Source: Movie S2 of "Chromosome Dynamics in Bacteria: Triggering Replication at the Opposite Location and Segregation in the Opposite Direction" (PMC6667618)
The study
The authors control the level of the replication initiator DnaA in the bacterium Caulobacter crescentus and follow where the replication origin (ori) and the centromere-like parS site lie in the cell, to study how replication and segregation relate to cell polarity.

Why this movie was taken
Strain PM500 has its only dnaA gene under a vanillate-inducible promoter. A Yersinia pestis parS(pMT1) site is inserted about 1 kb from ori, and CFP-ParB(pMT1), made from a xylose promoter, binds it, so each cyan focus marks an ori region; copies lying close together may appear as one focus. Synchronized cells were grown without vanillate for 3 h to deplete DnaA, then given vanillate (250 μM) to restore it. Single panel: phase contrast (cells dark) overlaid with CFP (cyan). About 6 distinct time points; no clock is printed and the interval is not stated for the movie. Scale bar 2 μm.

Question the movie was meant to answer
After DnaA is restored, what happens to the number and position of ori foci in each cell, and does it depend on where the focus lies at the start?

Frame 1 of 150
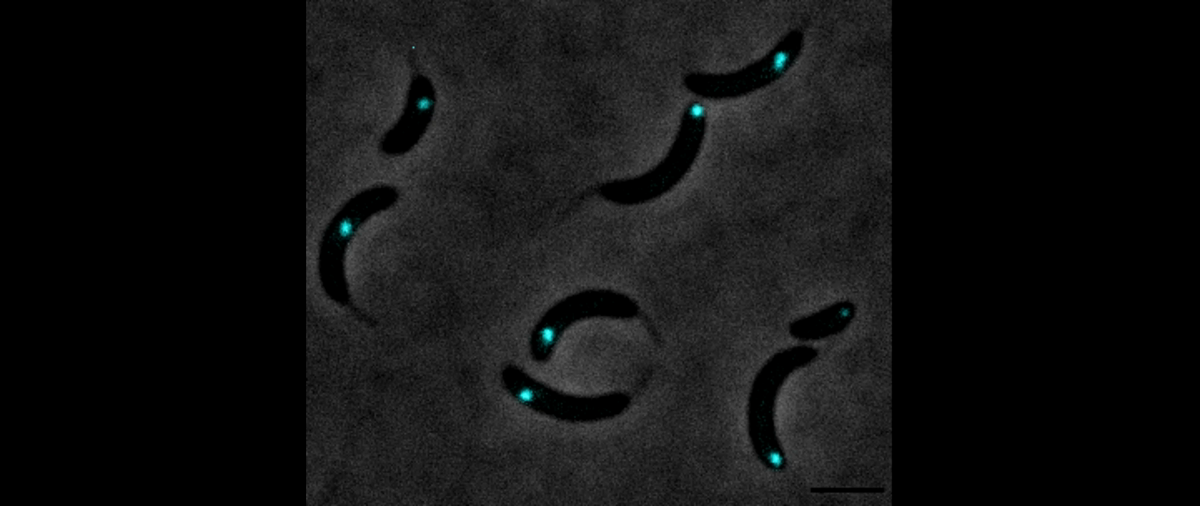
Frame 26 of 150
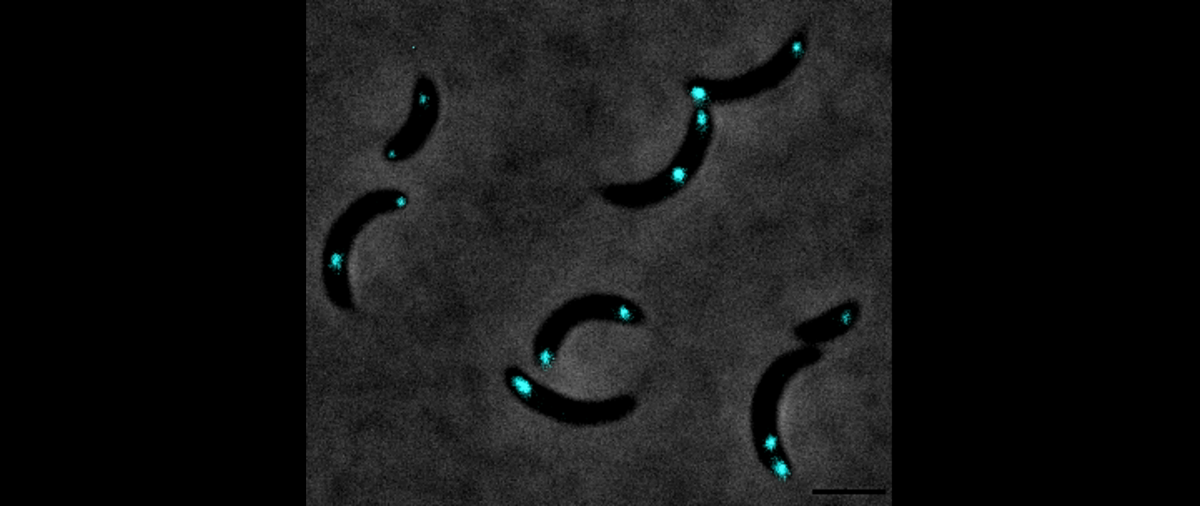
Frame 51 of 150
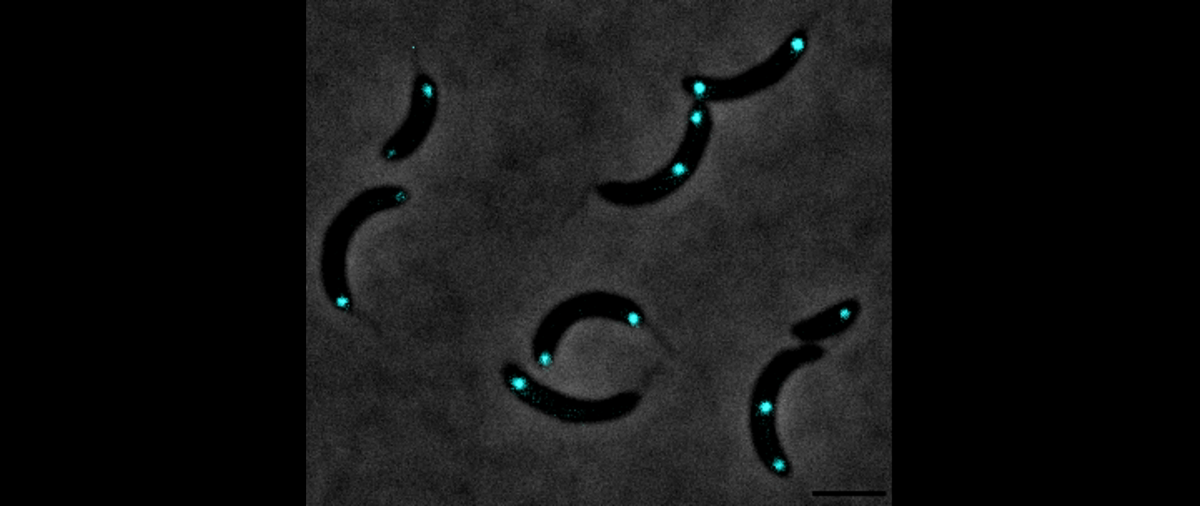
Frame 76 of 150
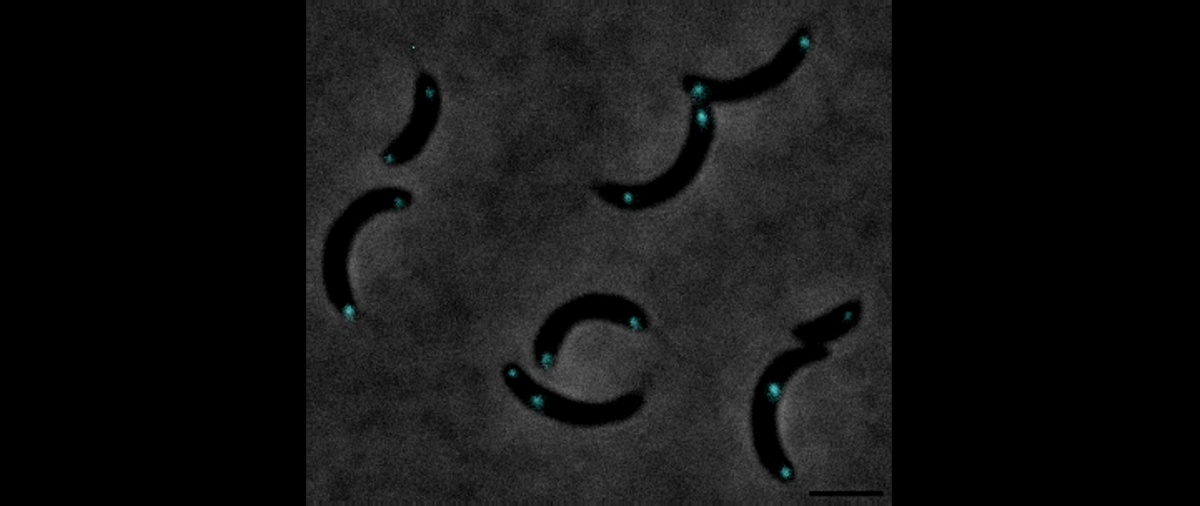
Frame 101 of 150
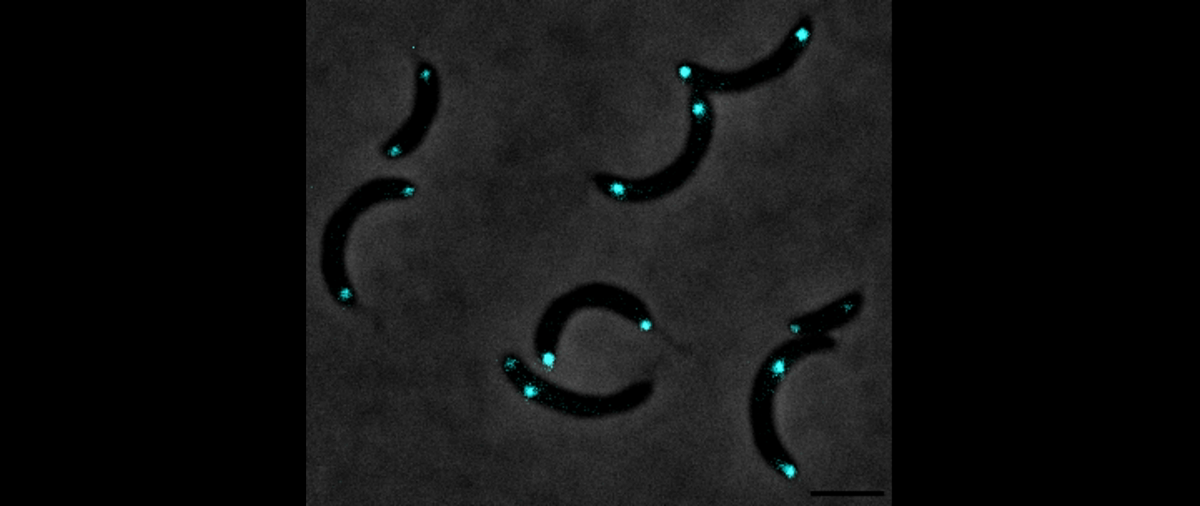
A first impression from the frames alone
From an internal start, both sisters leave in opposite directions, and the new pole is reached first. Seen: the single internal focus is replaced by one at the new pole and one displaced toward the stalk by frame 26. The second docks by the stalk only by frame 51. No copy keeps the original position. Established: in the normal cycle one sister stays polar while ParA moves the other. Inference: both copies may be transported when neither is anchored, or the unreplicated origin may first have drifted between sampled frames. The order of arrival could mean that the two poles differ in capture or in ParA gradient. This is one cell.

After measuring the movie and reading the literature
Mid-cell chromosome origins split toward opposite poles
When a bacterial chromosome starts copying from inside the cell instead of its usual end, the two copies of its starting point end at opposite ends and, in the five cells measured, the stalkless end was reached first, a sequence already pictured in the same paper.

In Caulobacter the replication origin normally sits at the stalked end; after copying, one sister stays and the other crosses the cell. Here cells had lost DnaA for three hours, many origins had moved inside the body, and replication was then switched on.

What could not be tested comes first. The movie has six separate images, so the split itself is not seen; ParA and PopZ were not imaged in this cell; and too few cells start at mid-cell to judge arrival order.

The observation is correct. The left long cell's lone focus lies at 0.44 of the length from the stalkless end. One image later there are foci at 0.02 and 0.66; in the next, both ends are occupied. The result hardly changes with threshold and the foci are far above noise.

Five internal-start cells could be tracked, two here and three in Movie S3. Both poles were finally occupied in 5 of 5, and the new pole was reached first in 5 of 5. The two foci lay on opposite sides of the earlier position in 4 of 5. The exception, the top S3 cell, sent both copies toward the new pole before the second turned back to the stalk. Another S3 cell's second focus also moved back and forth. So 'both leave in opposite directions' fits the target but is not a rule.

For the target I favour duplication inside the cell followed by transport of both sisters. The lower-left S3 cell helps: its lone focus moved away from the new pole just before two foci appeared. The paper offers a mechanism, apparent ParA gradients on both sides of mid-cell centromeres (Fig 6) and blocked segregation with ParA-D44A (Fig 5), but its action in this cell is inference. Drift to the new pole before copying remains possible, since unreplicated origins do drift there (Movie S1; Fig 2).

The order of arrival says little about polarity. Four of the five cells start nearer the new pole, so distance suffices. Only the top S3 cell starts nearer the stalk, and it may already have been segregating. PopZ absence at the stalk is not an obvious cause (Fig 7).

The sequence is already in print: the mid-cell row of Fig 4A shows it with the centromere label, very probably using the S3 lower-left cell itself. Fig 4B reports fastest segregation from mid-cell, credited to distance. Mycobacteria likewise send sisters both ways. The only remainder is an uncounted arrival order, a minor point.

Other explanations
(1) Lone origin drifts to the new pole, duplicates there, one sister returns (about 25% for the target). For: PM500 origins drift to the new pole without replication (Movie S1; Fig 2, a check, about 75% there by 3 h), and S2 ring-cell foci were 103 px apart one image after a single focus, so speed is sufficient. Against: drift in Fig 2 takes about 2 h; S3 lower-left drifted the other way. (2) Arrival order is only distance. For: 4 of 5 cells start nearer the new pole, so they cannot separate the ideas; the authors also explain fast mid-cell segregation by shorter distance. Against: S3 top alone, nearer the stalk, reached the new pole first, but it may already have been segregating at image 1. The simplest account of order. (3) Inherent bias to the new pole: one informative cell, open. Missing PopZ at the stalked pole is not an obvious cause: Fig 7 shows stalked-pole PopZ in both patterns of mid-cell cells. (4) Artefact: under 5%; foci persist inside the outline.

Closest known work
Nearest: PMC6667618 (the source, opened), Fig 4A mid-cell row: same depletion/restoration design and same sequence; differs in label (parS, not ori). What is left as new is only a count of arrival order, 5 of 5 cells here, mostly explicable by distance. PMC6007833 (opened, passages): in Mycobacterium smegmatis a ParB focus near mid-cell splits, one going toward or staying near the ParA-rich new pole and the other toward the old pole (78% of splitting cells); normal cycle, subpolar end points, no arrival order in the passages read. PMC6650430 (opened, passages): Hyphomonas, one copy migrates from a polar start. PMC10120649 (opened, keyword search only): Caulobacter ParA and polar release; only a reference-list hit returned, otherwise abstract opening seen.

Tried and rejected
Brightness as copy counter: scaling changes and saturation. Focus elongation as a sign of duplication: not distinct from neighbours. Fig 4A as an independent repeat: very probably the S3 lower-left cell. 'Opposite directions from the start' as a rule: fails in S3 top, 1 of 5. Not counted: S2 top-right (outline merges with its neighbour), S2 lower-ring (tracker missed foci; second focus still internal at the end), S2 right and the cells starting at or near a pole, including S2 upper-left (0.30 from its stalk end), where one sister stays on the stalk side as in the ordinary pattern. Scale-bar detection failed, so distances are pixels and fractions.

